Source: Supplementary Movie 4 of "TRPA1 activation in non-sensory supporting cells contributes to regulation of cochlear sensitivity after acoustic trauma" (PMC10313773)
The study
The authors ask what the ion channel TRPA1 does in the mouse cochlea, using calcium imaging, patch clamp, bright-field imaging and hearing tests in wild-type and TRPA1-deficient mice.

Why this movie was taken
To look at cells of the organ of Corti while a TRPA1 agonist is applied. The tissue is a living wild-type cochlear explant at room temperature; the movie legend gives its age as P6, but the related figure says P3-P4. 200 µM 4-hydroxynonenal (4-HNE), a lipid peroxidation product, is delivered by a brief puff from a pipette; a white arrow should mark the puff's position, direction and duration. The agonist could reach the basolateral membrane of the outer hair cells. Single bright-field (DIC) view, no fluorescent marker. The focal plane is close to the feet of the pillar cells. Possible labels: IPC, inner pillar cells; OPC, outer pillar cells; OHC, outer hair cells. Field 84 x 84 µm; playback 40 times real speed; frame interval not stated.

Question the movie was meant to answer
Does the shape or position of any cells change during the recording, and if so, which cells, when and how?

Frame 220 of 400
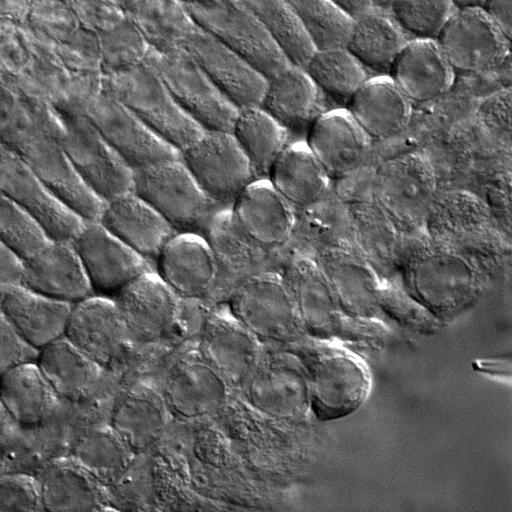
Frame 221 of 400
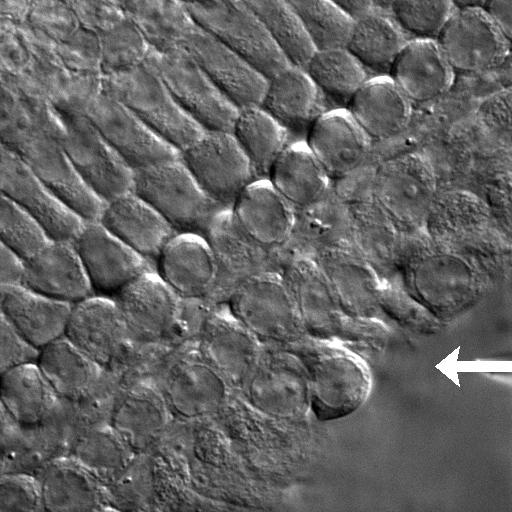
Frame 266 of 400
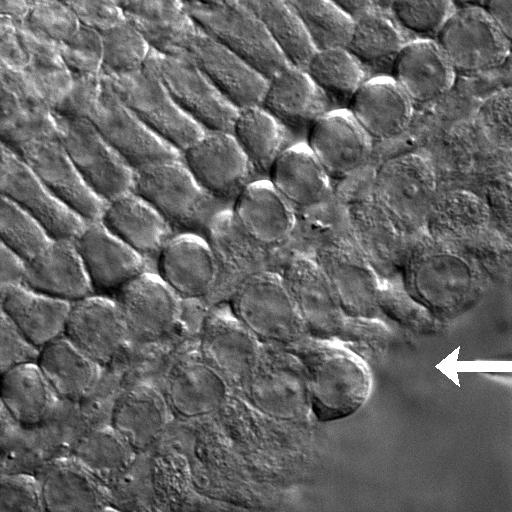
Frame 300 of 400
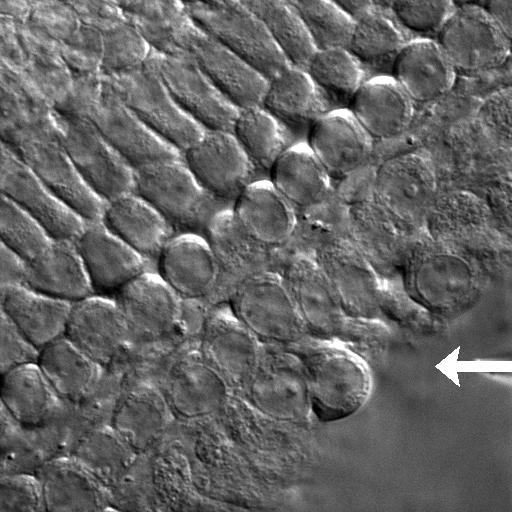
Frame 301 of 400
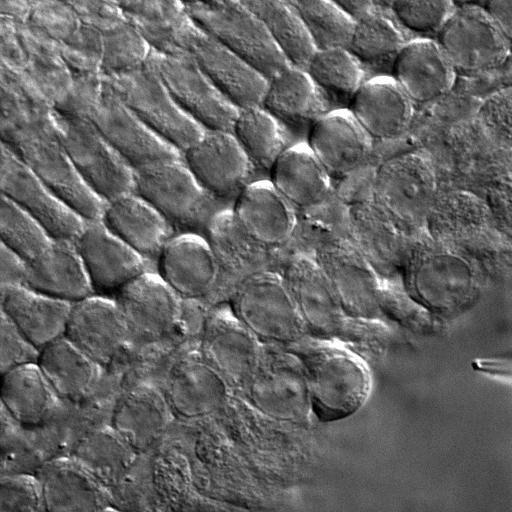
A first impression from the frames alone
Outer pillar cells narrow in a staircase during the puff while adjacent outer hair cells hold their outlines. Seen: movement begins about two frames after the arrow appears, then repeats at about 245-260 and 286-294 without full recovery, until the most active lateral edge lies about 1.1 µm inside its position before the puff. The first row of presumed outer hair cells changes by about 0.1 µm or less, and the bulging edge cell facing the jet does not deform with the row. Established: 4-HNE can open the calcium-permeable channel TRPA1. Inference: the cells reached first transmit a signal to more contractile pillar cells, or pillar cells respond directly. Stepwise summation suggests repeated calcium events rather than one sustained contracture. Causation is not shown, because similar events occurred before the puff.

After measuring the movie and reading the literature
Pillar cells narrow stepwise; motion usually starts medially
In this one explant, support cells beside the outer hair cells narrow in steps during the chemical puff, as the paper already plots, and in most of the events measured the inner-side tissue moves a second or two earlier, as it also did in an event before the puff.

What could not be tested comes first: there is no calcium signal, vehicle puff or Trpa1-null movie, so nothing here shows what causes the steps.

Outer pillar cells flank the first row of outer hair cells. In this explant they narrow in steps while 4-HNE is puffed from the lateral side. The timing is as described (peaks at 226, 248-256 and 288). Four cells step at the first puff events by 0.1-0.4 µm, against a null of +0.10 ± 0.07 µm, but only one steps clearly at 286. The full staircase belongs to that cell and to the row mean, which ends about 0.65 µm inside; 1.1 µm is reached only on the best rays. Steps continue after the puff and the deepest point is near 330. Hair cells do not narrow, but several slowly widen by 0.1-0.4 µm.

Where does each event begin? The outer pillar band was last to reach half-rise in 5 of 7 events, and later than medial tissue in 54 of 63 strips. One of the five, at 137, had no puff. Two events (108, 288) do not give a strict order, and at a low threshold event 223 fails. No lateral motion precedes the steps, which speaks against, without excluding, the idea that cells reached first signal inwards; Movie 3 does start on the lateral side.

Are the steps repeated events or one contracture? Six discrete onsets with the relaxation of the pre-puff event reproduce the traces (R2 0.977 and 0.959). A tonic term adds at most 0.001, alone reaches only 0.70 and 0.72, and 0 of 500 random onset sets matched. Against this, amplitudes were free, one event set the relaxation, and with faster relaxation a tonic term would help. That these are calcium events is inference from waves that cross to Deiters' cells in 1.67 s (PMC6484507). Uncaged calcium narrows pillar cells much more slowly (Fig 7c), so the mechanism stays open.

Does the puff raise the event rate? 4 of 6 events fall in it (p 0.048), or 3 of 5 (p 0.124); against the time after it, p 0.25. One movie with a splice cannot decide. The paper's 11 wild-type and 7 null explants (P = 0.048) support a TRPA1 effect on average.

The finding is in the source paper: Fig 6f plots the steps, the hair cell, the spontaneous dip and the recovery, and the authors discuss spontaneous contractions. Only the motion order and the summation fit remain, for one explant, and known medial-to-lateral waves make them expected.

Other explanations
A. Lateral cells reached first signal inwards to the pillars. No lateral motion precedes the steps here, but motion cannot exclude a silent calcium signal; Movie 3 at onset and the paper's Hensen-to-Kölliker spread in P1-P2 tissue favour it. As the trigger of the clustering: about 35%.
B. Direct action of 4-HNE on outer pillar cells. Does not explain event 137 or the usual order; a small tonic part remains possible. About 10%.
C. One sustained contracture, the paper's delayed, long-lasting response. Tonic-only fit is poor (0.70, 0.72) and steps continue after the puff, yet a small tonic part cannot be excluded. About 10% as the main component.
D. No effect of the puff, chance clustering of spontaneous events. 4 of 6 events fall in the puff rather than before it (binomial p 0.048), 3 of 5 if 248 and 256 are one (p 0.124); puff against after-puff, 4 of 6, p 0.25. Cannot be decided; the paper's explant averages argue against it in general. About 30% for this movie.
E. Jet pressure or focus shift. Event 137 has no puff, and lateral tissue and edge cell are still at onset. Under 5%; a blurred ledge left behind may inflate edge values.
F. Osmotic shrinkage, active contraction or pulling by medial tissue. Medial edges of C, E, G and H move little (G -0.13 at 137, C +0.10 at 222), F's by -0.31 at 137. Shape data cannot separate these.
Shares for A, D and C answer different questions and need not sum to one.

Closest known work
Nearest: PMC10313773 (source, opened). Same cells and stimulus; the staircase, flat OHC, spontaneous dip and null control are plotted in Fig 6f. Left as new: only the motion order in this movie (5 of 7 events, 54 of 63 strips) and the summation fit.
PMC6484507 (opened, passages): spontaneous Ca2+ waves from the greater epithelial ridge cross to Deiters' cells after 1.67 s. Same direction and similar lag; it is calcium, and the passages read give no pillar width.
PMC7015667 (opened, passages): P2RY1-driven shrinkage of inner supporting cells. Same kind of shape event in other cells.
PMC8871368 (opened, passages): TMEM16A-dependent volume changes seen in DIC at P5-7, 0.017 Hz on average; pillar cells not measured in the passages read.
PMC11695946 (opened, passages): in vivo supporting-cell Ca2+ waves; no pillar shape in the passages read.
Together these make medial-to-lateral spread expected.

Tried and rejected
Narrowed after re-check: 'pillar band last in five of five events' became 5 of 7 when events 108 and 248 were added and noise handling changed. A tonic-only account was tested and fits poorly. Jet pressure and focus shift rejected as main cause. Optical flow gave only a qualitative band, and the Methods also report it ineffective. Width tracking lost correlation at some edges of OHC a, c, d, e, g (and weakly f), pillar G medial (minimum 0.48), and jumped for D lateral early on. Two scripts failed. An event-rate effect of the puff was tested and left undecided.

